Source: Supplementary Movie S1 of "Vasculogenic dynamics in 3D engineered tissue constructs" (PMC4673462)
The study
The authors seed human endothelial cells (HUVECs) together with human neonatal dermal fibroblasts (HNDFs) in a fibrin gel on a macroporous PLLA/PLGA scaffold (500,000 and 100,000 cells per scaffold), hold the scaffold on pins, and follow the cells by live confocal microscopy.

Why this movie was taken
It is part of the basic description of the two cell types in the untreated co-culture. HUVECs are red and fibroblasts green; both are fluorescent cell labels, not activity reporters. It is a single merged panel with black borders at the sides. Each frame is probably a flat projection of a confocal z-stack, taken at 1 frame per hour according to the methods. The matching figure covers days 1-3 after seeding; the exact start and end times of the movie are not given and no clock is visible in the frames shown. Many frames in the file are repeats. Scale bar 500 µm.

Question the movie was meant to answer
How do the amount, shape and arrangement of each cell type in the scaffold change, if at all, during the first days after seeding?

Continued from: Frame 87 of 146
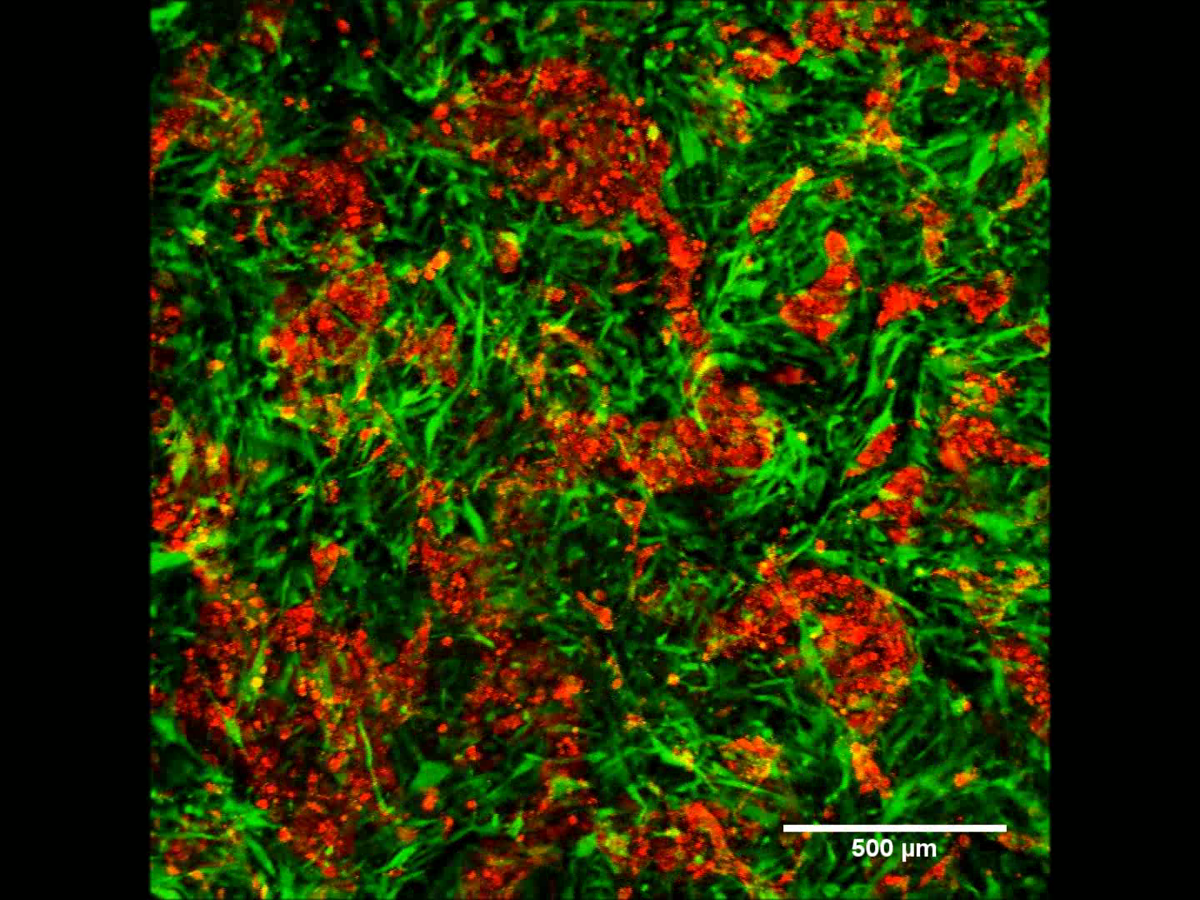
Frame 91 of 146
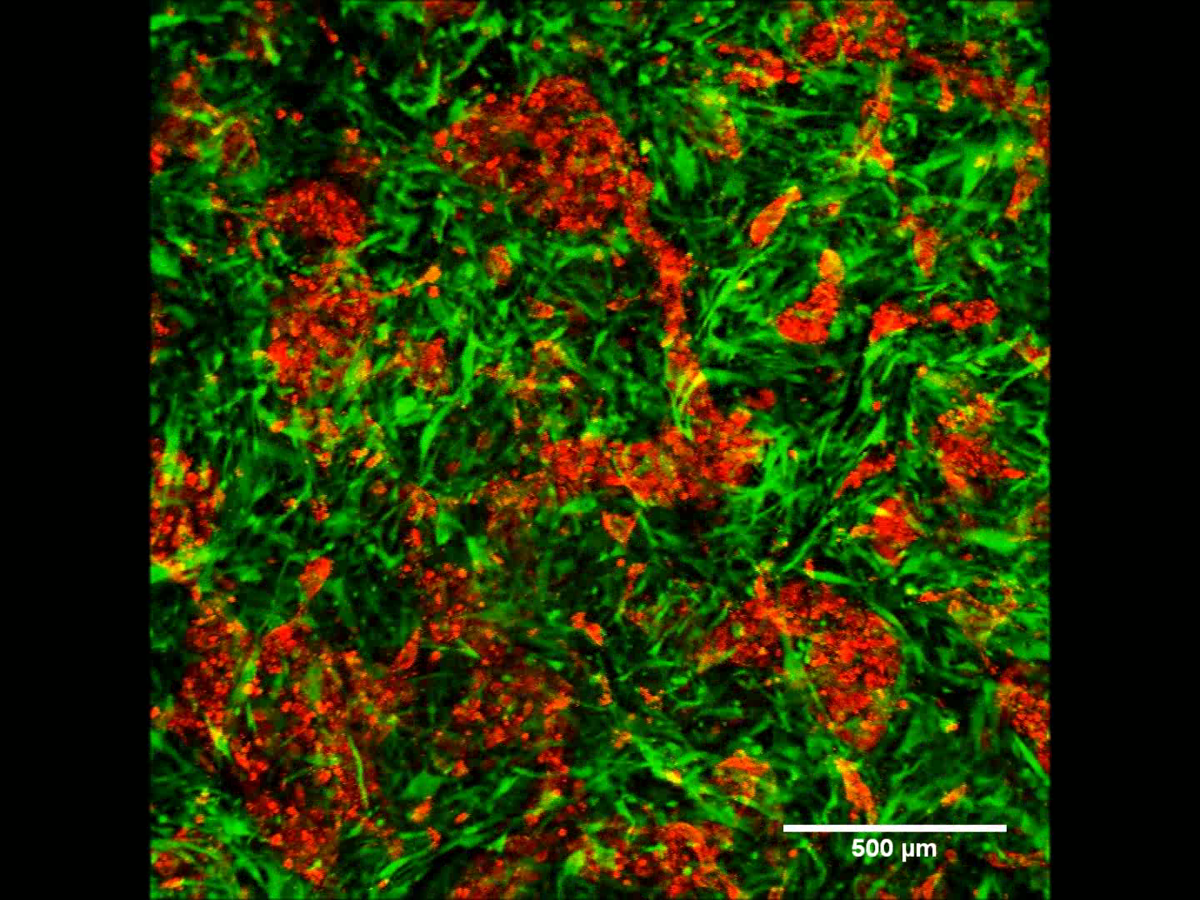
The HUVECs complete one bridge while its middle is already being drawn thin. The neck from the top island now runs down as an almost unbroken column and merges in projection with the central island, as its lower end fills in. At the same time its shaft narrows from roughly 65 to 50 µm across, and the top island becomes a little narrower and denser. A cord pulled from both ends would look like this, so the bridge is probably under strain rather than thickening into a stable link; some cells may also be leaving it for the islands. Right of the comma-shaped body, two neighbouring clusters join into a short bar. By contrast, the lower-right island loses its tail, which remains as a separate spindle, probably because a thin contact failed as the main mass contracted. No lumen can be resolved.

Fibroblasts at the bridge's lower end change from a curved band to several fine processes lying nearly parallel to it. They could be following the same tensed fibrin or supporting the endothelium, but depth overlap leaves contact unproven. The fibroblast stream right of centre persists in a looser form, and neither population shows a clear change in number.

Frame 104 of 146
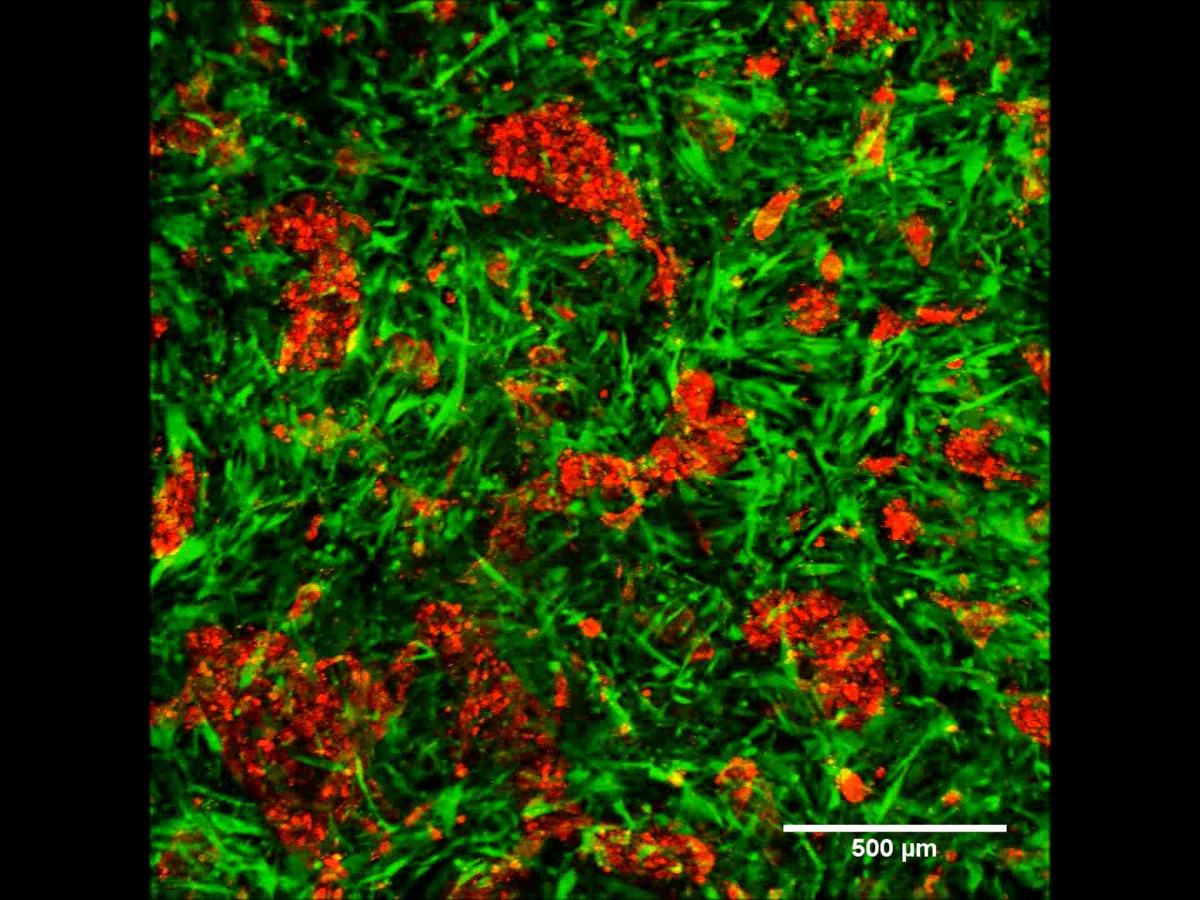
The HUVECs lose their main bridge, so contraction into islands is winning over network formation for now. The column between the top and central islands first thins, most sharply near its lower end, to about 30 µm at its waist, then parts by the next new image, probably within about an hour. A gap of roughly 80 µm opens to about 150 µm as the upper stump shortens and frays and the lower one draws in to a rounded knob, as expected if a cord under tension gives way and each end is pulled into its own cluster. Other links fail too: the comma-shaped body splits into a small oval and a round cluster, the short bar thins, and the upper-right strand breaks into pieces. Joining continues locally, as two clusters at upper left merge into a stout column.

Fibroblasts now occupy the gap left by the bridge, and the processes crossing its lower end are gone. They may have pulled the cord apart or simply moved in afterwards. HUVEC area falls faster here than before, by about a third; this fits compaction, but loss of cells or fragments is also possible.

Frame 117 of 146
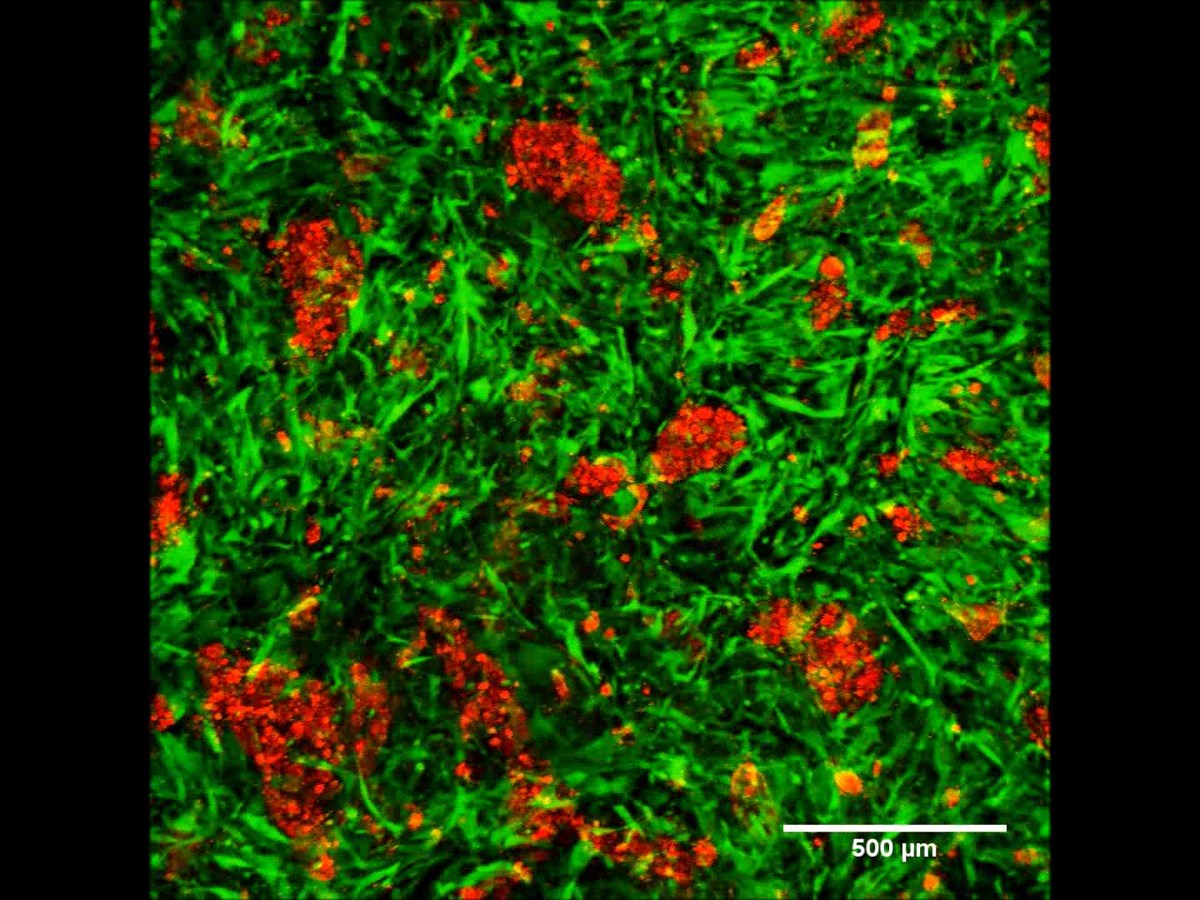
The HUVECs finish dismantling the broken bridge and round up into isolated islands, so cohesion and contraction still outweigh network formation. The top island's frayed stump first breaks into granular bits, then the island itself becomes a compact block. On the other side of the gap, the knob sinks into the central island, which becomes a smooth oval and lastly separates from the cluster to its left. Cells probably maximise contact with one another once no cord holds them under tension. The upper-left column draws in its side arm to form a single wedge, so that merger fed an island rather than a cord. The large lower-left patch contracts and sheds a side piece. Granular fragments left behind could be dying cells or stragglers.

Fibroblasts fill the widening gaps, while their fan right of centre loosens. A small HUVEC ring left of the central island surrounds fibroblast signal, so it is not evidence of a lumen; in a projection, encirclement is also uncertain.

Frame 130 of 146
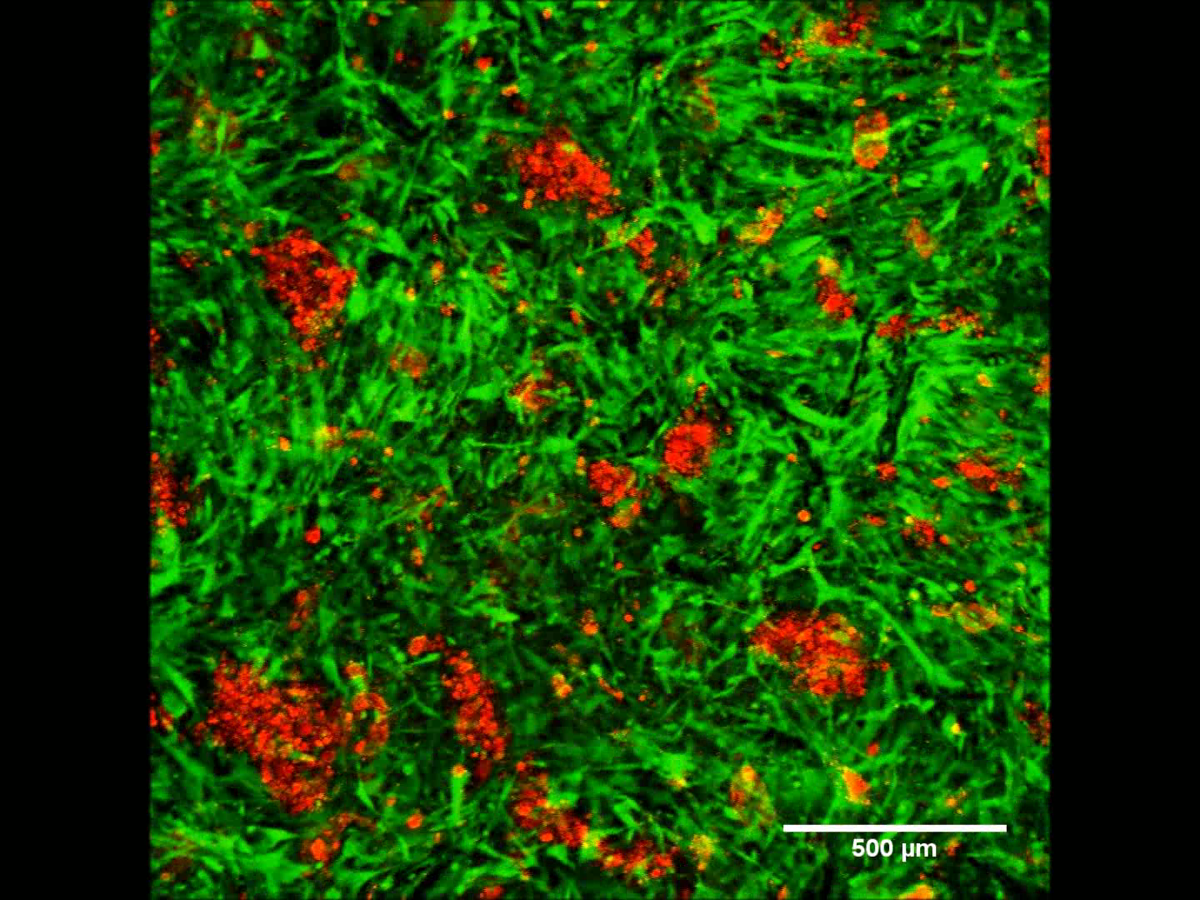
The HUVEC islands keep shrinking, but now some shed cells at their edges, so compaction alone no longer explains the loss of area as well as I suggested. The central island contracts from a broad oval to a small, round cluster of about half the area in roughly three hours without becoming brighter, then ends with a trail of loose granules above it. The top island narrows and its smooth border turns ragged. Cell death or weakening adhesion is likely, though cells could also be dispersing or moving in depth. Elsewhere cohesion holds: the lower-right island gathers its two lobes into one mass, and the upper-left wedge shortens and broadens. The strand beside the lower-left patch thins and separates from the chain below it.

The small ring left of the central island opens into an arc and is largely lost beside its neighbouring cluster, so it was not a stable lumen. Fibroblasts close in around the shrinking islands and form a denser sheet right of centre, through spreading, migration or proliferation. The cells there are more crowded but no better aligned than before; their common direction, if anything, weakens.

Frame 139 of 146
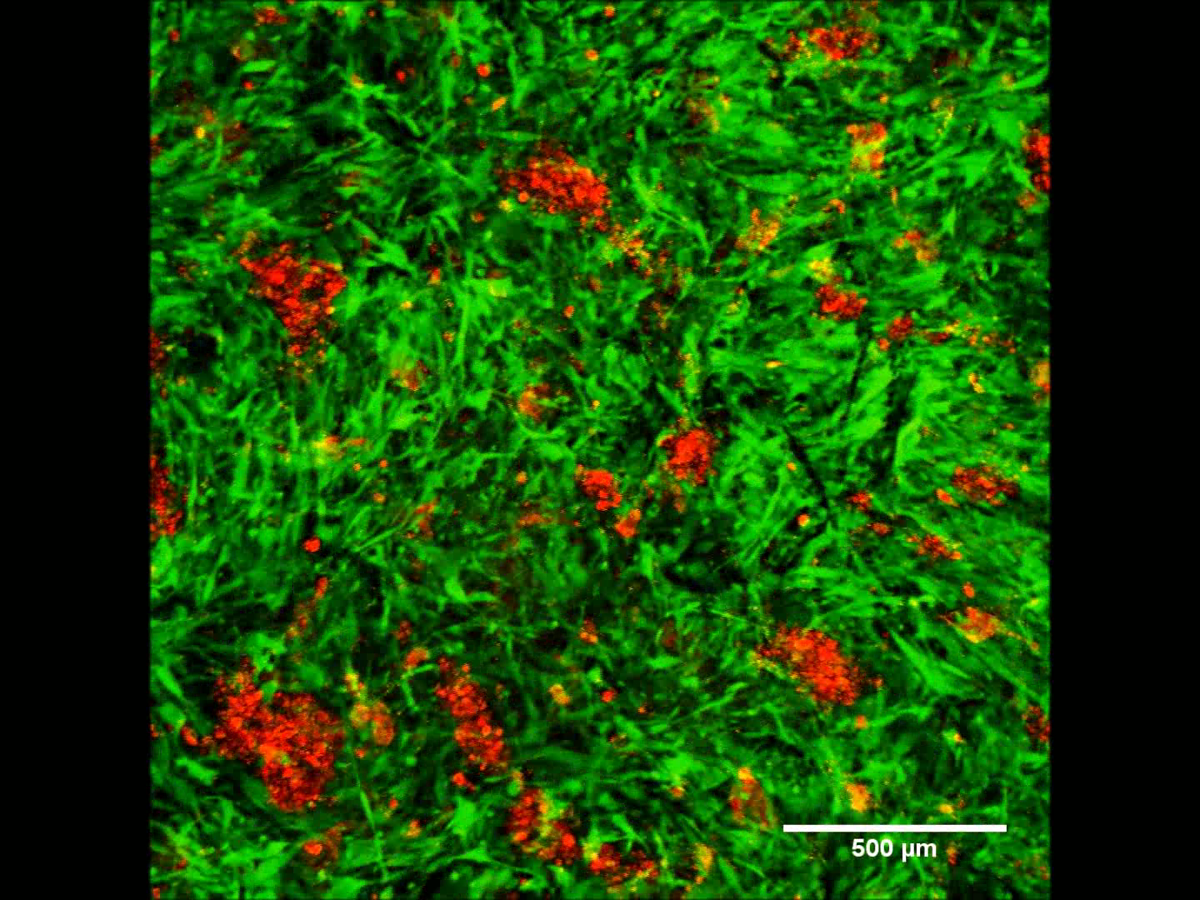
The HUVECs are still retreating into separate islands, and the weaker groups are breaking up. The lower-right island draws its broad lobe into a smaller oval, losing about a quarter of its area, and the ring beside the lower-left patch closes into a compact ball, so cohesion and contraction continue. But the central island, after losing the granules above it, stops shrinking: it keeps about the same outline while its edge turns ragged and its core dims, and its left neighbour splits in two. The upper-left wedge opens small gaps inside, and the short strand at right crumbles into specks. Death or failing adhesion would explain this pattern, though without a viability marker dispersal or movement in depth remains possible.

The fibroblasts are knitting into a more continuous sheet right of centre. The large branched cell above the lower-right island gives way to fan-shaped neighbours, and the dark clefts narrow, one to a thin slit. Cells are probably spreading until they meet and pulling on shared matrix, filling gaps rather than lining up further. Coverage is not uniform, as a darker patch opens below centre, and proliferation remains unproven.

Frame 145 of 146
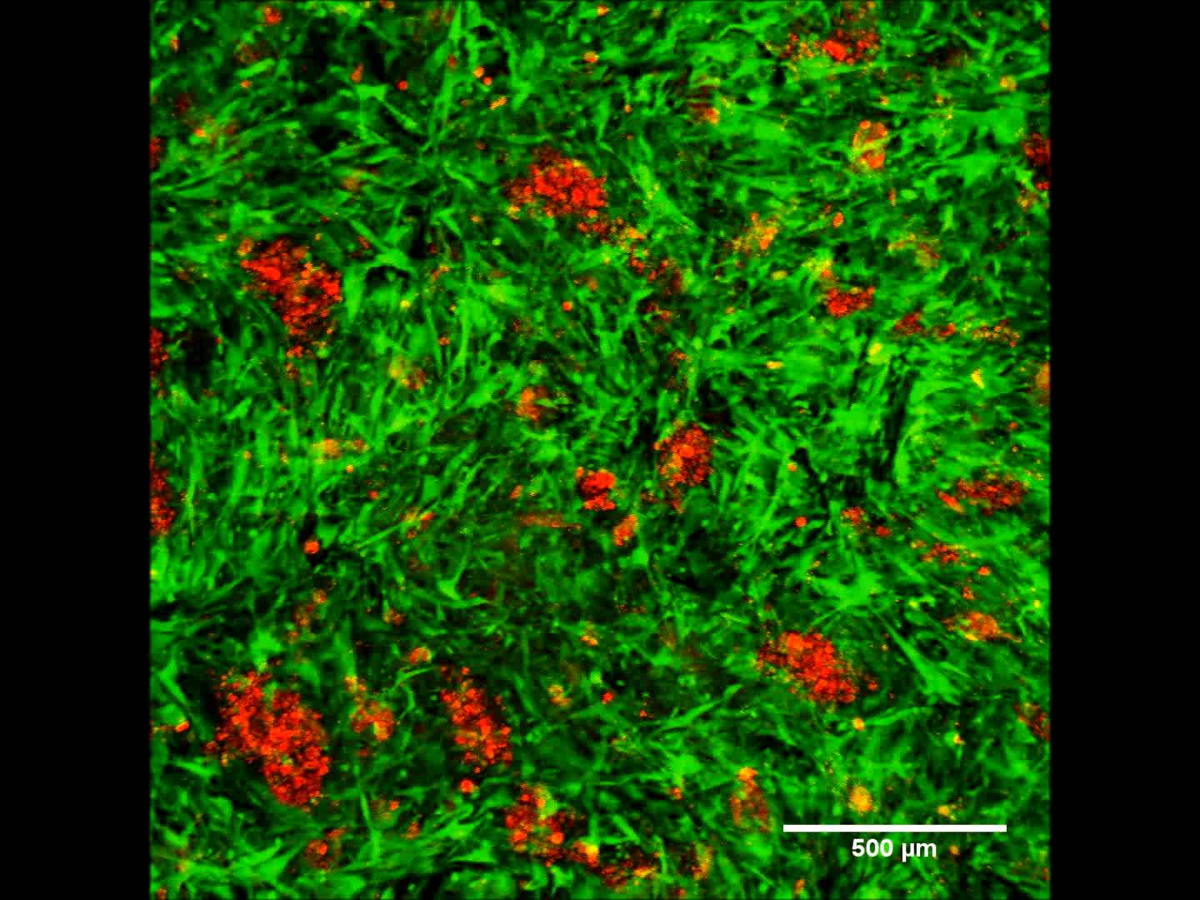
The HUVEC islands survive to the end of the movie, some loosening while others still contract. The central island stretches from a rounded cluster into a longer, more granular oval of about the same area, and its two left-hand neighbours stay separate. The large lower-left patch narrows into an oval with a pitted surface, the cluster beside it becomes more open, and the lower-right island shrinks slightly more. Weakening cell–cell adhesion or death would fit the loosening, but surrounding fibroblasts could also be deforming the islands. No continuous network forms and no lumen is resolved. That need not mean failure: clusters were the day-4 stage of HUVECs with HNDFs on this kind of scaffold, before networks formed (PMC4709933).

The fibroblasts still remodel their sheet: a broad, star-shaped cell now spreads above the lower-right island, and the long diagonal cleft shortens as processes close its upper part. A neighbouring cleft sharpens and a dark gap opens between them, probably because traction redistributes cells and matrix. Over the movie, fibroblasts go from scattered cells covering about a quarter of the field to a dense layer covering about three quarters, with local streams that come and go, while HUVECs go from confluent patches to isolated islands on about a tenth of it. Proliferation and death remain unmeasured.

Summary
Two cell types share a fibrin-filled scaffold and sort apart. HUVECs adhere to one another and contract, while fibroblasts spread and migrate into the spaces between them. The file holds 34 distinct images; in a companion movie with the same pattern of repeats the clock advances one hour per new image, so this one probably spans about 33 hours (about 4.3 frames per hour). At frame 1, HUVECs form densely packed, confluent patches among scattered spindle- and star-shaped fibroblasts. Over frames 10-49, HUVECs make and break short strands with little overall change in texture. From frame 74 to about 100, they coarsen quickly into islands and stout columns, one of which joins the top island to the central one. That bridge is continuous at frame 96 but thin, has parted by frame 100, and both ends draw back. At frame 117, islands are compact and mostly isolated; by frames 130-145, several are ragged within a dense fibroblast layer. Cohesion and traction probably drive the sorting. Late HUVEC decline may include detachment or death, but neither was measured.

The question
The movie answers this partly. Arrangement and shape are clear: HUVECs go from confluent patches (frame 1), through local strands (frames 10-49) and columns (frames 74-96), to separate islands (frames 117-145), without a continuous network. Fibroblasts go from scattered, already polarised cells to a dense layer, repeatedly changing shape; streams form locally, but alignment across the field barely rises. Amount is less clear. Fibroblast area rises from about 26% to 76% of the field. HUVEC area falls from 64% to 11%, but the drop to 39% by frame 19 comes mostly with dimming of both labels; the steepest later fall is around frames 96-109. Compaction, spreading and depth also affect area, so death and proliferation cannot be counted. Lumens and direct contacts are unresolved. Islands are probably a stage rather than an end: HUVECs with HNDFs on this kind of scaffold were clustered at day 4 and networked by day 14 (PMC4709933), and in companion Movie S2, clocked from day 3, similar HUVEC islands send out sprouts within about a day. One construct cannot show how typical this is.

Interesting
First, the HUVEC bridge thins as it completes, parts within about an hour (frames 96-100) and draws back at both ends, the gap growing from about 80 to 150 µm by frame 104. It was probably under tension; I am moderately confident. Laser-cutting intact bridges and measuring recoil, with and without blebbistatin, would test this; fibroblast-only inhibition would show whose force matters.

Second, the central, top and upper-left islands become smooth and compact before turning ragged (smoothest at frames 117-126), and the first two then stop shrinking at about frame 130; the lower-right island stays smooth and keeps contracting. Compaction may precede weakened adhesion or death, perhaps through poor supply inside, or loosening before sprouting. I am confident of the sequence in those islands, less of its cause. Caspase and viability reporters, HUVEC nuclear counts and VE-cadherin imaging, with longer recording, would separate these possibilities.

Third, small, compact bodies carry both labels, including a spindle at upper right from about frame 61, an oval cap on the comma-shaped body from frame 79, and others at lower right. They are not a late product. Fibroblasts might be wrapping or engulfing HUVECs or exchanging label, but confidence is low: across the field late overlap is no more than two independent layers would give. Optical sections, single-label controls and a lysosomal marker would test this.

